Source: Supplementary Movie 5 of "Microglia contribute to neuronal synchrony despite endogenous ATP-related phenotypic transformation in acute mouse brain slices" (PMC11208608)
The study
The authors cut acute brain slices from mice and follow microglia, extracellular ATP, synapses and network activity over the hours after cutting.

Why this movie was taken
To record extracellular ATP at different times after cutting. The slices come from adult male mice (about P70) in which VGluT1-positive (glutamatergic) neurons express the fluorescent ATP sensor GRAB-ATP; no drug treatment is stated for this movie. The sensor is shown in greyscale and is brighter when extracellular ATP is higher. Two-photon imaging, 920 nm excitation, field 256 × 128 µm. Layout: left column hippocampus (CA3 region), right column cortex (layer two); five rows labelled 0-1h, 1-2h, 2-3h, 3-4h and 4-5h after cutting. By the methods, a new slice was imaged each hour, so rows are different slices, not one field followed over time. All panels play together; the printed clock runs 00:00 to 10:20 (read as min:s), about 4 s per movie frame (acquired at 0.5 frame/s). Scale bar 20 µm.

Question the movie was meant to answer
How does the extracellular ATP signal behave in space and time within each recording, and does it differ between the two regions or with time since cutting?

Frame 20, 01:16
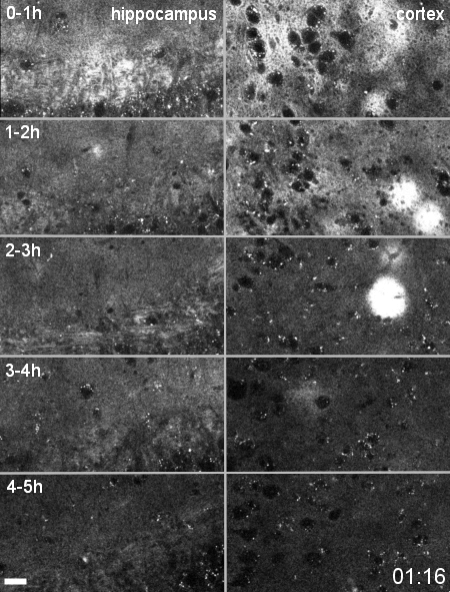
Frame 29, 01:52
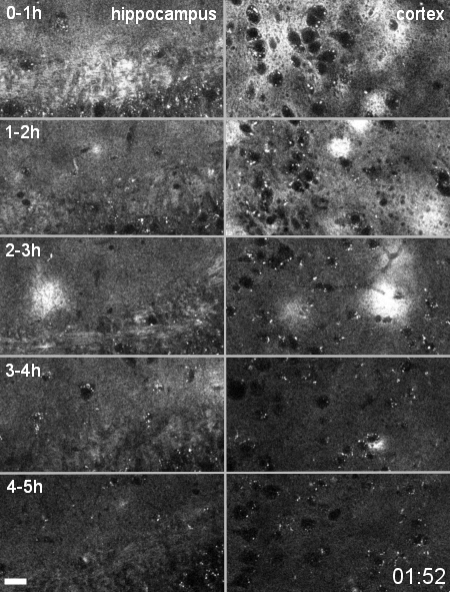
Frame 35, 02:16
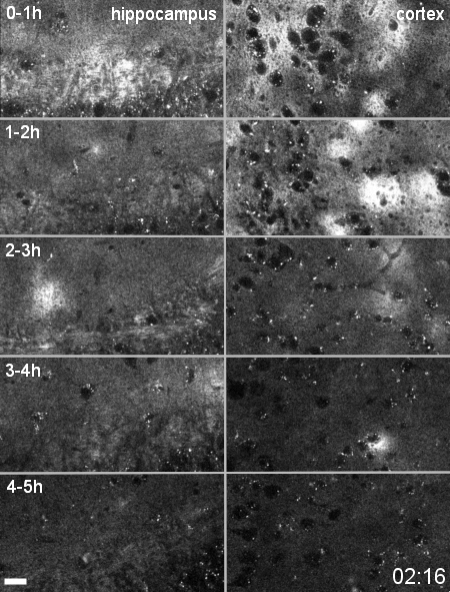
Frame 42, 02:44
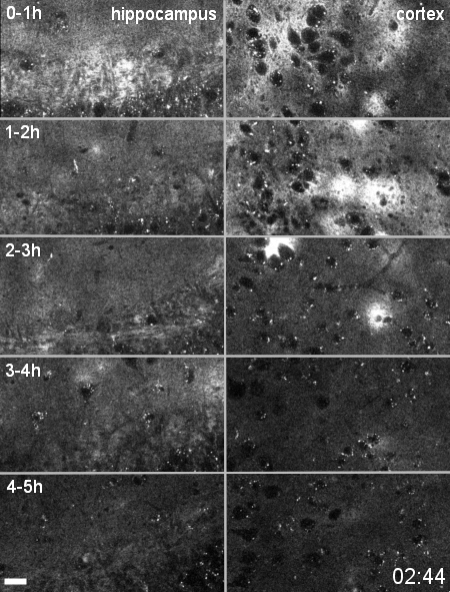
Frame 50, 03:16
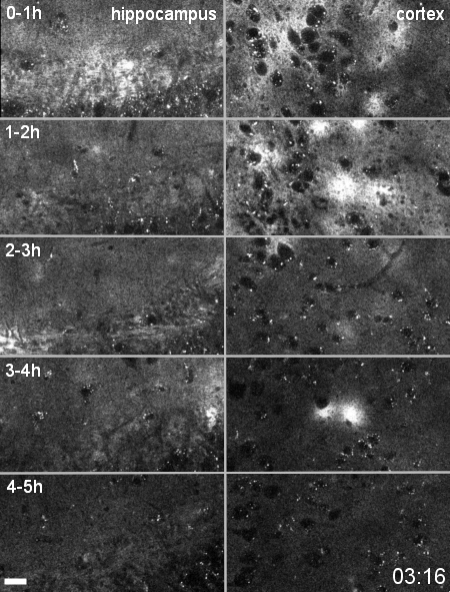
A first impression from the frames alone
New bursts often ignite 25-40 µm from a burst that has just begun or is still bright. Close pairs recur: 1-2h cortex at 01:12-01:16, 02:00-02:04, 02:36-02:44, 07:20 and 10:04-10:08; 3-4h cortex at 03:16; 2-3h cortex at 08:04-08:44, where three neighbouring sites fire in succession. Each has its own core, so diffusion alone does not create the second one. Established knowledge: ATP can evoke further ATP release through purinergic receptors. Inference: release may be locally contagious over a few tens of micrometres without becoming a wave. Chance overlap in a busy field, or one vulnerable patch of tissue, remains possible.

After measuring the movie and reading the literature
Neighbouring ATP bursts pair up about by chance
In slices of mouse cortex, ATP bursts do sometimes start near each other, but such pairs (15 within about 12 seconds among 91 bursts, against 12 expected when burst times are shuffled) are not clearly more frequent than chance, so the movie does not show one burst setting off another.

Acute brain slices release ATP in focal bursts. The first reader noticed cortical bursts that start 25-40 µm from one that has just begun or is still bright, and suggested local contagion. The decisive test, blocking ATP signalling, cannot be made with these movies. The other, a comparison with shuffled times, came out null.

The examples exist: two separate cores are seen in 1-2h cortex at 01:12, 02:36, 07:20 and 10:04, in 3-4h cortex at 03:16, and a run of nearby sites in 2-3h cortex. Three of the five pairs listed for 1-2h cortex begin in the same 4-s frame, so no order can be given, and one pair (02:00) is about 50-58 µm apart.

Among 91 hand-checked onsets in the three fields named, neighbour pairs (15-46 px) starting within three frames numbered 15, against 12.0 when times were shuffled among sites; over all distances and lags the global p was 0.38. Some single bins lean the reader's way: same-frame pairs 5 against 2.3, and 25-40 µm within one frame 7 against 2.6 (p 0.013, uncorrected) at one possible scale, but 3 against 2.0 at the other. An automatic list gives p 0.014 at up to eight frames, with global p 0.24.

The 'still bright' form also fails: 23 of 111 onsets had a bright neighbour beforehand, against 22-25 expected once each burst's own glow is excluded. My earlier figure of 28 was inflated by that glow. Other fields of the movie gave 0 pairs against 2.3 (54 events) and 1 against 0.85 (31 uncurated events).

Whole uninjured slices in Movie 6 gave 1 pair against 2.0 and 11 against 12.9, though looser thresholds gave a few bins near p 0.05 and the pixels are coarse.

How much contagion would have been seen? Triggering of 10% of events is detected in 70% of simulations, 5% in only 15%. The 1-2h field alone detects 20% in three of four. A small effect there remains possible.

The best explanation is coincidence of independent bursts in busy fields; 7 of the 9 pairs within two frames come from the 1-2h field. Why pairs look regularly spaced is inference: one-cell territories would set a minimum visible gap, and the authors tell reviewers that bursts match astrocyte territories (unpublished). The cell source was not tested.

I found no burst-to-burst correlation in the source text, Figs 4 and 5, Supplementary Figs 4 and 5 or the review file. The paper does suggest ATP-induced ATP release under ecto-ATPase block. In touched, cultured astrocytes, one study argues against regenerative release. Nothing new in biology is left, only a null test.

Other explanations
(1) Weak local contagion by released ATP (about 12%). For: short-lag lean above; authors mention 'presumably ATP-induced ATP release' under ecto-ATPase block. Against: no excess after a bright neighbour (23 of 111), none at lag up to 10 frames (40 vs 40.5), none in 54 other-field events or Movie 6 strict lists. Not excluded: about 5-10% overall, up to about 20% in 1-2h cortex.
(2) One release seen as two cores, coupled cells, or a common trigger (about 8%). For: three of five listed 1-2h cortex pairs start in one frame. Against: only 5 vs 2.3. Not separable from (1) at 4 s per frame.
(3) A tissue patch that becomes active for a minute or so (about 5%). For: automatic list z>20, lag up to 8 frames, 49 vs 37.6 (p 0.014 uncorrected); the 2-3h run of f116-f132. Against: curated lists at the same lag 35 vs 31.0 (p 0.22). Clustering of sites alone is kept by the shuffle.
(4) Growing rims counted as second bursts. Seen in raw detections (f12/f14), removed by eye; would inflate pairing.
(5) Glow hiding new bursts: would hide pairs mainly below 25 px; saturated share at 15-46 px is 2% or less. Reduced contrast below saturation was not modelled.

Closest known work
Nearest opened: PMC11208608 (source): the same bursts and the idea of ATP-induced ATP release; no pairing test.
PMC10830686 (review, opened at passages): localised spontaneous ATP events with GRAB-ATP in astrocytes (Hatashita 2023; Wu 2022). Same kind of event; nothing on neighbours in the passages read. I did not open those primary papers.
PMC5640625 (opened at passages): touched astrocytes in culture; ATP is released near the stimulated cell and diffuses outward, and the authors argue against regenerative release. Same question, different preparation and stimulus.
PMC10547170 (abstract opening only): ATP-mediated local calcium signals in patterned human astrocytes, stimulated culture.
What is left as new: only a null pairing test on these movies; no new biology.

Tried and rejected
Raw automatic detection without curation (rims); kept only as a check at three thresholds. My first bright-neighbour null (28.1) was inflated by each burst's own glow; rerun with glow excluded gives 22.4-25.0, so I dropped any suggestion of a deficit. The p 0.013 bin is one of many, was looked at after the pairs were chosen, and depends on the scale. Movie 6 injured panels: P20 motion along the cut (inferred), P74 too few close pairs (0 vs 1.2 at 5-8 px within 1 frame). Movie 7: crops. Blocker comparison: the paper blocks P2Y12 and CX3CR1 only.

